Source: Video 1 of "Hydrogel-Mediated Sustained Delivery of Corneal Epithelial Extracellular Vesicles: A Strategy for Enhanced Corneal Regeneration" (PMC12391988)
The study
The authors isolate extracellular vesicles (EVs) from immortalised human corneal epithelial cells (IM-HCEpiC), mix them into a cross-linked thiolated collagen/PEG-maleimide hydrogel intended for corneal repair, and study their distribution, motion and release. No cells are in view.

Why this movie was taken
It is one of three particle-tracking movies (EVs in hydrogel, EVs in PBS, silica nanoparticles in hydrogel). Green is fluorescence; the EVs were labelled with the dye CFSE, which attaches to their proteins. Gels were imaged about 2 days after mixing, on a confocal microscope with a 20x objective, as a 50-image time series. Single panel. The coloured circles, lines and numbers are overlays from the tracking software (MTrackJ in ImageJ): each colour and number is one tracked particle, not a marker. Frame interval and scale are not stated for this series. The file has no printed label naming the sample, so the identification rests on file order.

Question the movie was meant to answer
How do individual EVs move within the hydrogel over time, and do all tracked particles behave alike?

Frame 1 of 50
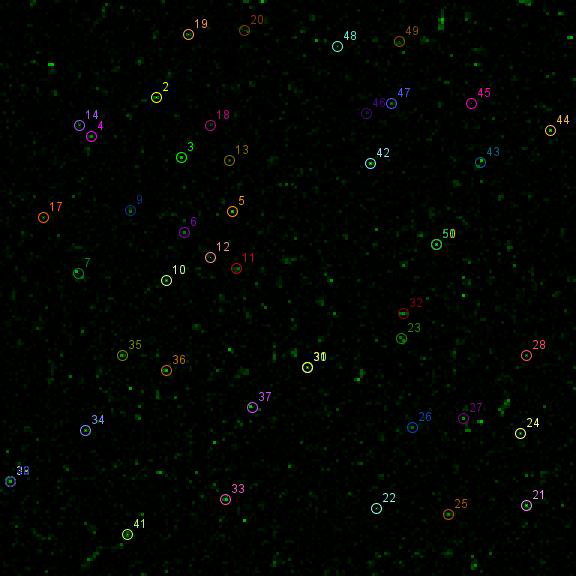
The system is a population of extracellular vesicles, membrane-bound packets of protein and RNA released by corneal epithelial cells, now held without their parent cells in a cross-linked collagen/PEG network. Such vesicles are typically tens to a few hundred nanometres across, so each spot is a diffraction- and pixel-limited glow rather than a vesicle's outline. CFSE bound to their proteins reports where labelled protein is, though dye aggregates could look similar.

In fluid, thermal collisions would keep vesicles wandering. In a gel, mesh comparable to vesicle size can cage them, and adhesion to collagen, perhaps through surface integrins, or reaction with leftover maleimide could pin them. Larger, water-filled pockets would leave others mobile. Tracking asks which of these regimes each vesicle occupies, which bears on how the gel would retain or release its cargo in a cornea.

About two days after mixing, the vesicles are dispersed across the field as separate points of uneven brightness, with a few larger patches that are probably clusters or out-of-focus vesicles. The faintest specks cannot be told from noise. Circled particles mark starting positions with no paths yet, so this frame shows distribution, not mobility. A few circles carry overlapping numbers, so tracks may not all be independent vesicles.

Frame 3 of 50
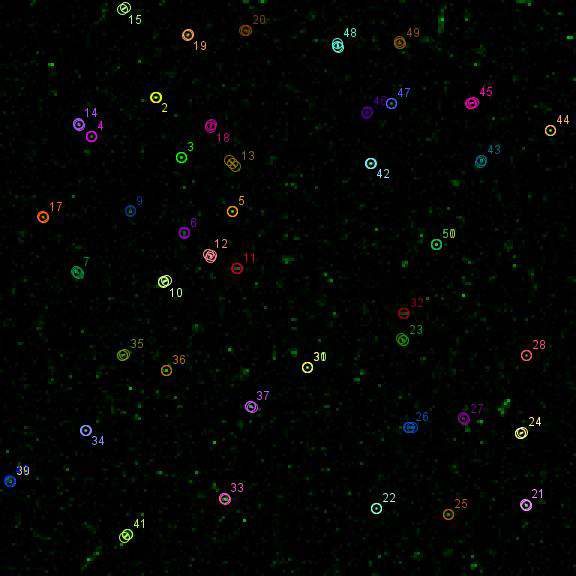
The vesicles now begin to separate by mobility: many stay held in place while a few shift slightly, which fits a gel that restrains them unevenly. Particles 3, 4, 5, 22, 28 and 44 keep essentially the same positions over two frame steps, as expected if the network cages them tightly or they adhere to collagen. Particle 13 makes the clearest move, taking two successive steps the same way, while 10, 26 and 41 shift by less. These shifts point in different directions and near neighbours stay put, so drift of the whole gel is an unlikely cause; small thermal excursions within looser pockets are more probable.

Caution is needed, because most of the shifts are only about a pixel and 13 is faint, so noise could move its apparent centre. Two steps also cannot distinguish free diffusion from rattling in a cage: a caged vesicle should keep returning, whereas a free one should spread further with time.

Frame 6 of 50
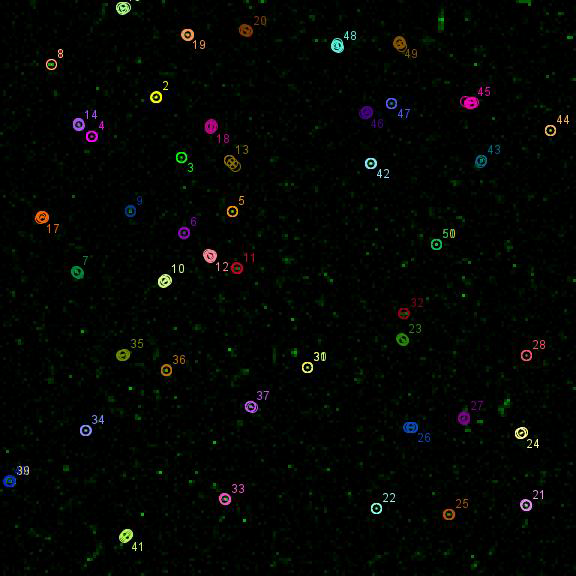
Most vesicles remain confined: the mobile ones retrace small areas and the rest stay put, which favours local rattling over outward spread. Particle 13, the clearest mover earlier, appears to return to its starting end by frame 4 and covers no new ground, so its first run of steps no longer suggests sustained travel. Particles 10, 12, 18 and 41 also fill in patches they already occupied, as expected of vesicles jostled thermally within a pocket or on a flexible tether. Particle 45 makes a larger sideways excursion at about frame 5 and seems to come back, while 17 and 49 shift slightly.

Meanwhile 3, 4, 5, 22, 28 and 44 still hold position, probably caged tightly or bound to the network. Shifts of a pixel or so could still be localisation noise, and slow escape may need longer to show. Particle 8 is only newly tracked; its spot was already present at frame 3.

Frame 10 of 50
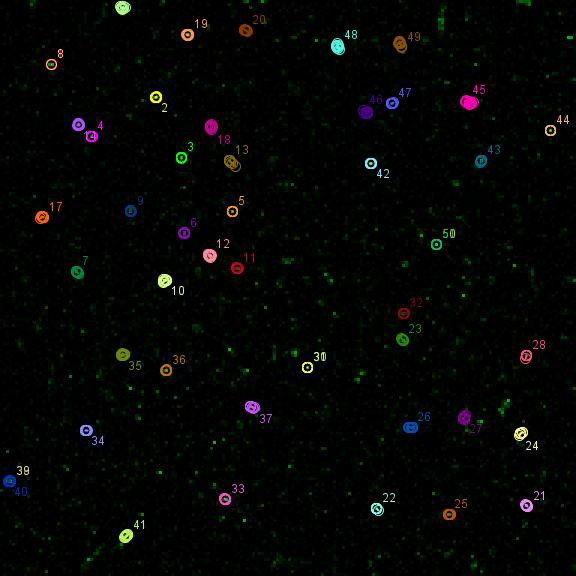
The vesicles remain trapped close to where they started, and even the apparent movers keep returning. Particles 22 and 28, which I listed as holding position, each make one small shift, at frames 7 and 8, but both are back on their starting spot in the next frame. A vesicle in a snug pocket or on a short, flexible tether could be nudged by thermal motion and pulled back this way, yet a single-frame shift near the smallest resolvable step is just as well explained by localisation error, so neither is shown to be mobile.

Particle 49 shifts further, to one side of its start at frames 9 and 10, as it did once at frame 4, so that side may be accessible space or may hold another faint source. Particles 37 and 48 each widen their patch slightly around frame 9, while 45 mostly fills in ground it had already covered and 13 gains almost none. Particles 5 and 50 still barely move, so they are probably bound or tightly caged. No tracked vesicle sets off on a long path. That supports local rattling over free diffusion on this timescale, although slow hopping between pockets remains possible.

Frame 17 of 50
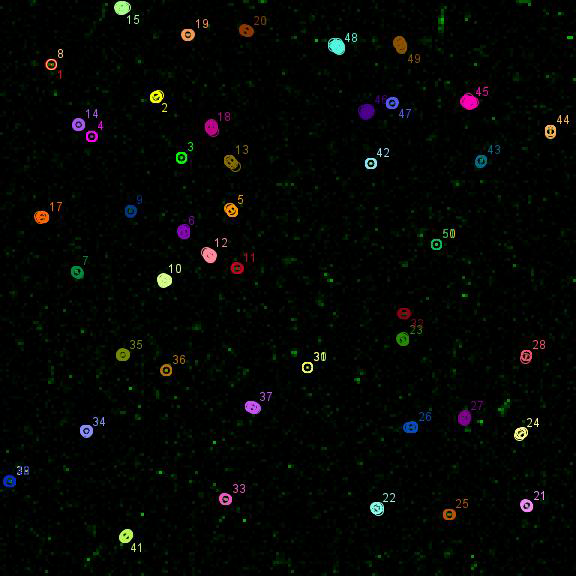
The vesicles are still held locally, but one begins to favour a new position: particle 49 keeps to one side of its start from frame 14 onward and reaches further by frame 17. It visited that side briefly at frames 4, 9 and 10, so it may be settling into an adjoining space, although a faint spot visible there at frame 1 could instead be drawing the tracker.

Particle 5 stays put through frame 13, shifts at frames 14 and 15 and is back at its start at 16. Particle 44 shifts at frame 13 for one frame only, with a smaller repeat at 16. A vesicle on a flexible tether, or in a pocket whose strands fluctuate, could behave this way, as could localisation errors on faint spots; such brief shifts do not show that either was released.

Particle 12 makes a brief excursion at frame 11 and comes back, 6 reaches out in the same frame, and 18 extends the opposite way at frame 14. These scattered directions and times argue against drift of the gel. Particles 3, 4, 42 and 50 remain fixed, so restraint is still uneven. No vesicle has clearly escaped.

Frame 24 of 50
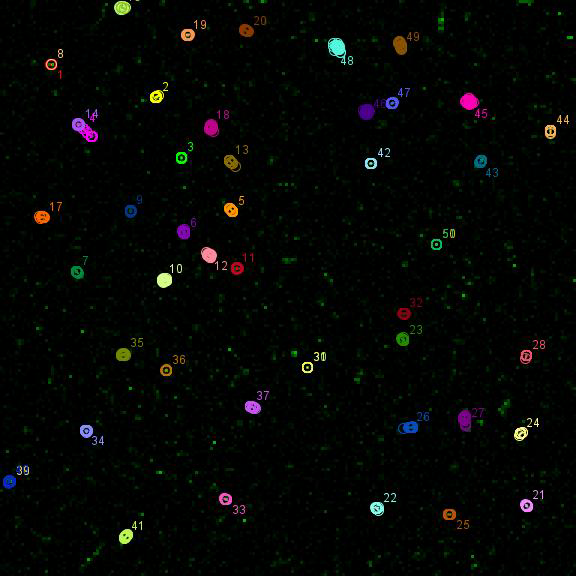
Confinement now looks intermittent. Particle 4, steady through frame 18, shifts toward its neighbour 14 at frame 19, reaches furthest at about frame 20, is back at its start at 22 and 23, and is out again at 24. I had listed 4 as fixed at frame 17, so that was only a long dwell. A vesicle freed from a weak collagen contact could slip into adjoining space and return this way. However, 14 stays put and the path points straight at it, so the tracker may instead be blending the light of two neighbouring vesicles.

Particle 27 does something similar: it shifts at frame 20, is back at 21, then stays displaced from 22 to 24. It heads for an untracked spot that had been sitting beside it since frame 1, so capture of the tracker by that light is at least as likely as a hop between pockets. Particle 26 makes a single-frame excursion at frame 21, toward a faint source that brightens in that frame, and returns. Particle 48 also widens its patch, while 49 stays to one side of its start.

Most others, including 3, 42 and 50, gain no ground. Scattered local shifts, several aimed at neighbouring light, fit neither gel drift nor general free diffusion.

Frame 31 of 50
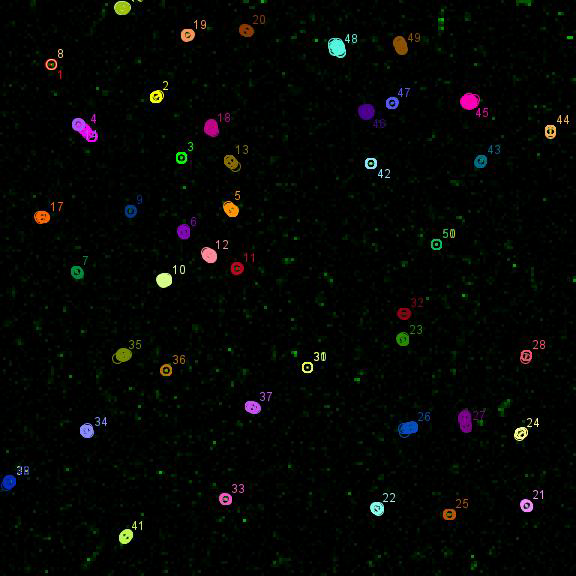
The gel still holds its vesicles locally, but two tracks now keep to positions away from where they began. Particle 4 stays part of the way toward 14 throughout and no longer returns to its start, and 27 stays beside the untracked spot it moved toward, apart from one return at frame 29. Either vesicle could have settled in an adjoining pocket. In each case, though, the track stops short of a stationary neighbour's light, which is also where a tracker averaging two sources would come to rest.

Others keep the pattern of long dwells broken by brief shifts. Particle 35 rattles within one patch until it steps sideways at frame 30 and is back at 31, as expected if a restraint or tether pulls it back, although one mislocated faint spot would look the same. Particle 34 shifts slightly at frame 27 and returns. The overlapping group 38–40, perhaps one light source tracked more than once, gains a position at frame 26 toward a small spot that flares beside it.

Particle 26 reaches again to the side of its earlier excursion. Particles 3, 36, 42 and 50 gain no ground. No tracked vesicle has clearly escaped, so release by free diffusion looks unlikely on this timescale.

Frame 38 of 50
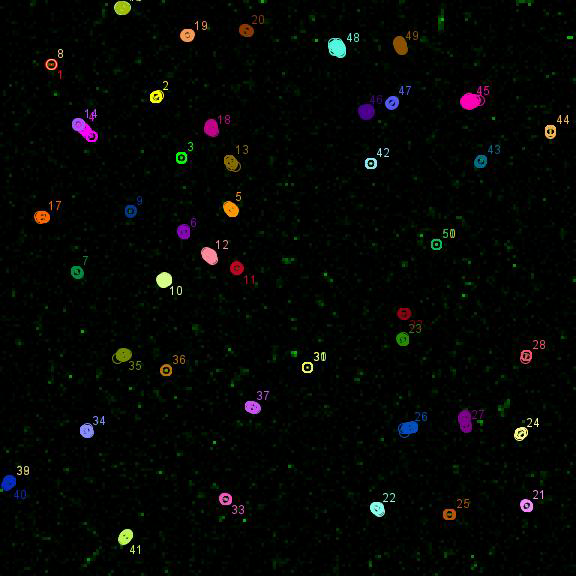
The vesicles remain confined, and the clearest motion is a brief excursion followed by a return. Particle 45 steps sideways past its familiar patch at frame 33, is largely back at 34 and 35, and reaches part of the way out again at 36. Its trip near frame 5 went to the opposite side, so the two do not mark one opening. A loose pocket or flexible tether could allow excursions either way. However, a faint glow was already showing just outside the patch on this side before 45 reached it and brightens at frame 33, so the tracker may have been caught by a neighbouring source.

Particles 12 and 22 widen their patches slightly toward the same side around frames 36 and 37, but most others gain no ground, so gel drift is unlikely. Particle 4 adds nothing past 14, and both it and 27 mostly keep their displaced positions without moving on.

Particles 3, 36, 42 and 50 still show no displacement. Adhesion to collagen, covalent linkage or a tight mesh could each hold them, and motion too small to resolve would be missed. Repeated return without accumulating distance favours retention over free diffusion, though rare escapes may take longer than this series.

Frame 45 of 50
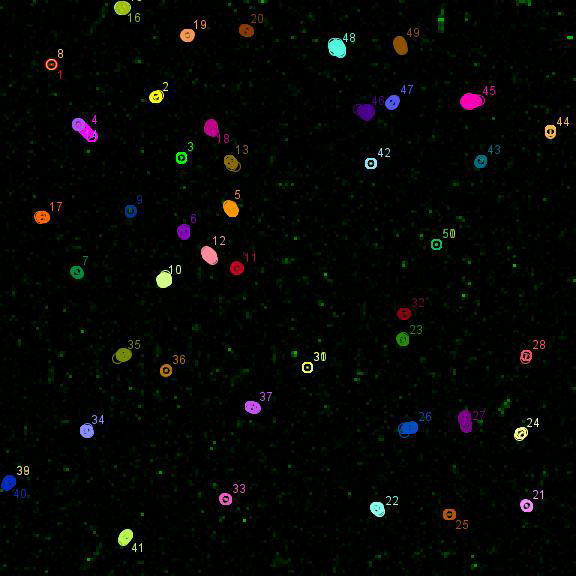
The gel still restrains its vesicles locally, and particle 46, until now kept to a compact patch, makes the same kind of trip as 45 and 35. At frame 39 it reaches sideways, away from its neighbour 47, and is back by frame 40, with a partial repeat around frame 44. A vesicle on a flexible tether or in a pocket with a side opening would do this, but one mislocated faint spot could look the same. Particle 41 makes a one-frame reach at frame 40 toward a neighbouring spot that brightens just then, so borrowed light probably explains that one.

Particle 45 goes part of the way back toward its frame 33 side at frames 42 and 45, which fits either a repeatedly accessible space or a steady source of light there. Particle 10 gains a slight step at frame 39, 47 widens between 42 and 45, and 5 and 12 extend together at 45. Because 3, 36, 42 and 50 gain no ground in those frames, a common gel shift is unlikely.

Because the tracks accumulate, patches can only widen. Apart from 4 and 27, which stay displaced beside their neighbours, the vesicles keep returning to their old sites, which favours confinement with rare excursions over free diffusion.

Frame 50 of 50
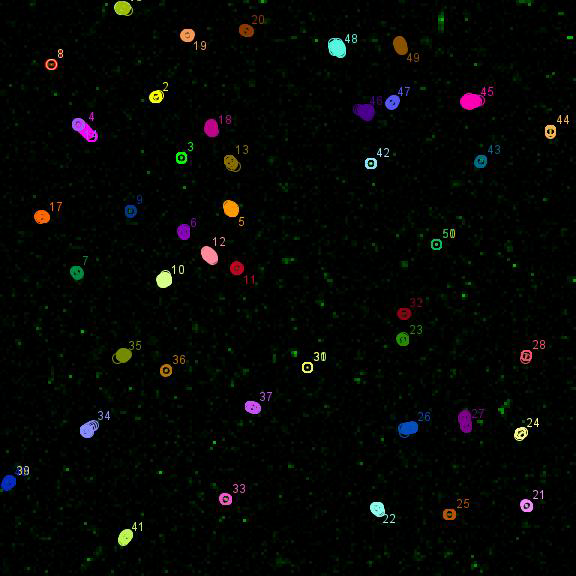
The gel holds its vesicles locally to the end, but particle 34 makes the most persistent late shift. It sat in one patch with only slight shifts until frame 46, steps toward one side at frame 47, reaches a little further at 48, then stays partly displaced through 49 and 50. Several successive off-centre positions are harder to dismiss as one mislocated spot. The vesicle may have lost a weak collagen contact or entered an adjoining space, though a tracker caught by nearby light remains possible, and the series ends before showing whether 34 returns.

Particle 16 extends slightly sideways at frame 47 in a different direction, while 3, 36, 42 and 50 gain no ground, so whole-gel drift is unlikely. Particles 4 and 27 end the series still displaced toward their stationary neighbours.

Overall, the particles do not appear alike: some stay fixed, many rattle, a few make brief excursions, and 4, 27 and 34 end away from their starting points. None clearly escapes. That supports retention by the network, but cannot separate caging from binding, genuine short hops from light borrowed from neighbours, or exclude slower release.

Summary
Vesicles from corneal epithelial cells sit in a cross-linked collagen/PEG network, where thermal collisions push them and mesh, adhesion or chemical linkage could hold them back. The study's own dextran-based estimate puts the mesh at 14 to 140 nm, depending on assumed fibre radius, small enough to cage many vesicles. Over 50 frames most tracks remained near their starting points. The typical track's spread is already complete after one frame step and does not grow over 30, as expected for tight confinement, localisation error or both. Some fixed particles shifted once and returned: 22 and 28 at frames 7 and 8, 44 at 13. Brief excursions followed, including 26 at frame 21, 35 at 30, 45 at 33, 46 at 39 and 41 at 40. Three shifts lasted: 27 from frame 22 and 4 from frame 24, both part of the way toward a stationary neighbour, and 34 from frames 47 to 50. Particle 49 favoured one side from frame 14. The tracks show no common shift, so gel drift is unlikely. Local confinement explains this best.

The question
The movie answers this partly. Tracked particles mostly rattle or stay put, and none travels far. In the study's probable PBS movie, tracked spots keep covering new ground and the spot pattern is not repeated between frames, whereas here the pattern persists from frame 1 to 50. Tracks do not look alike: about a third, including 3, 36, 42 and 50, never leave their starting spot measurably, others fill broader patches, and a few make excursions. Whether that difference is physical is not settled, because many steps are near the smallest resolvable step, faint spots are poorly localised, and overlapping labels suggest duplicate tracks. Without scale or frame interval, no diffusion coefficient follows. Single-vesicle identity is unproven, and slow release remains possible.

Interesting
First, spots that were brighter at frame 1 tend to have more compact tracks (rank correlation −0.44 over 40 tracks). Larger vesicles or clusters may be held more tightly, but better localisation of bright spots is equally plausible. Confidence is moderate for the trend, low for the cause. Fixed beads of matched brightness would test this.

Second, several of the largest excursions (4, 26, 27, 41 and 45) point at a neighbouring spot, and for 26, 41 and 45 that spot brightens in the same frame. Apparent hops may therefore be the tracker mixing two stationary vesicles. Others, such as 35 and 46, do not fit this. In agarose, vesicles do hop between pores (PMC10938137), so real hops remain possible. Confidence is moderate. Refitting the raw images with two sources per site would test it.

Third, immobility is not limited to tracked spots: of the 34 brightest untracked spots at frame 1, 31 still glow above background at the same sites late on, with flicker and slight dimming. In the probable silica movie, tracks also stay compact, so vesicle proteins may not be needed for retention. Elsewhere, RGD-binding integrins do hold vesicles in far more open collagen (PMC11526431). Confidence is low to moderate, since silica size and surface are not given. Comparing trypsin- or RGD-treated vesicles with size-matched inert particles would separate caging from adhesion.

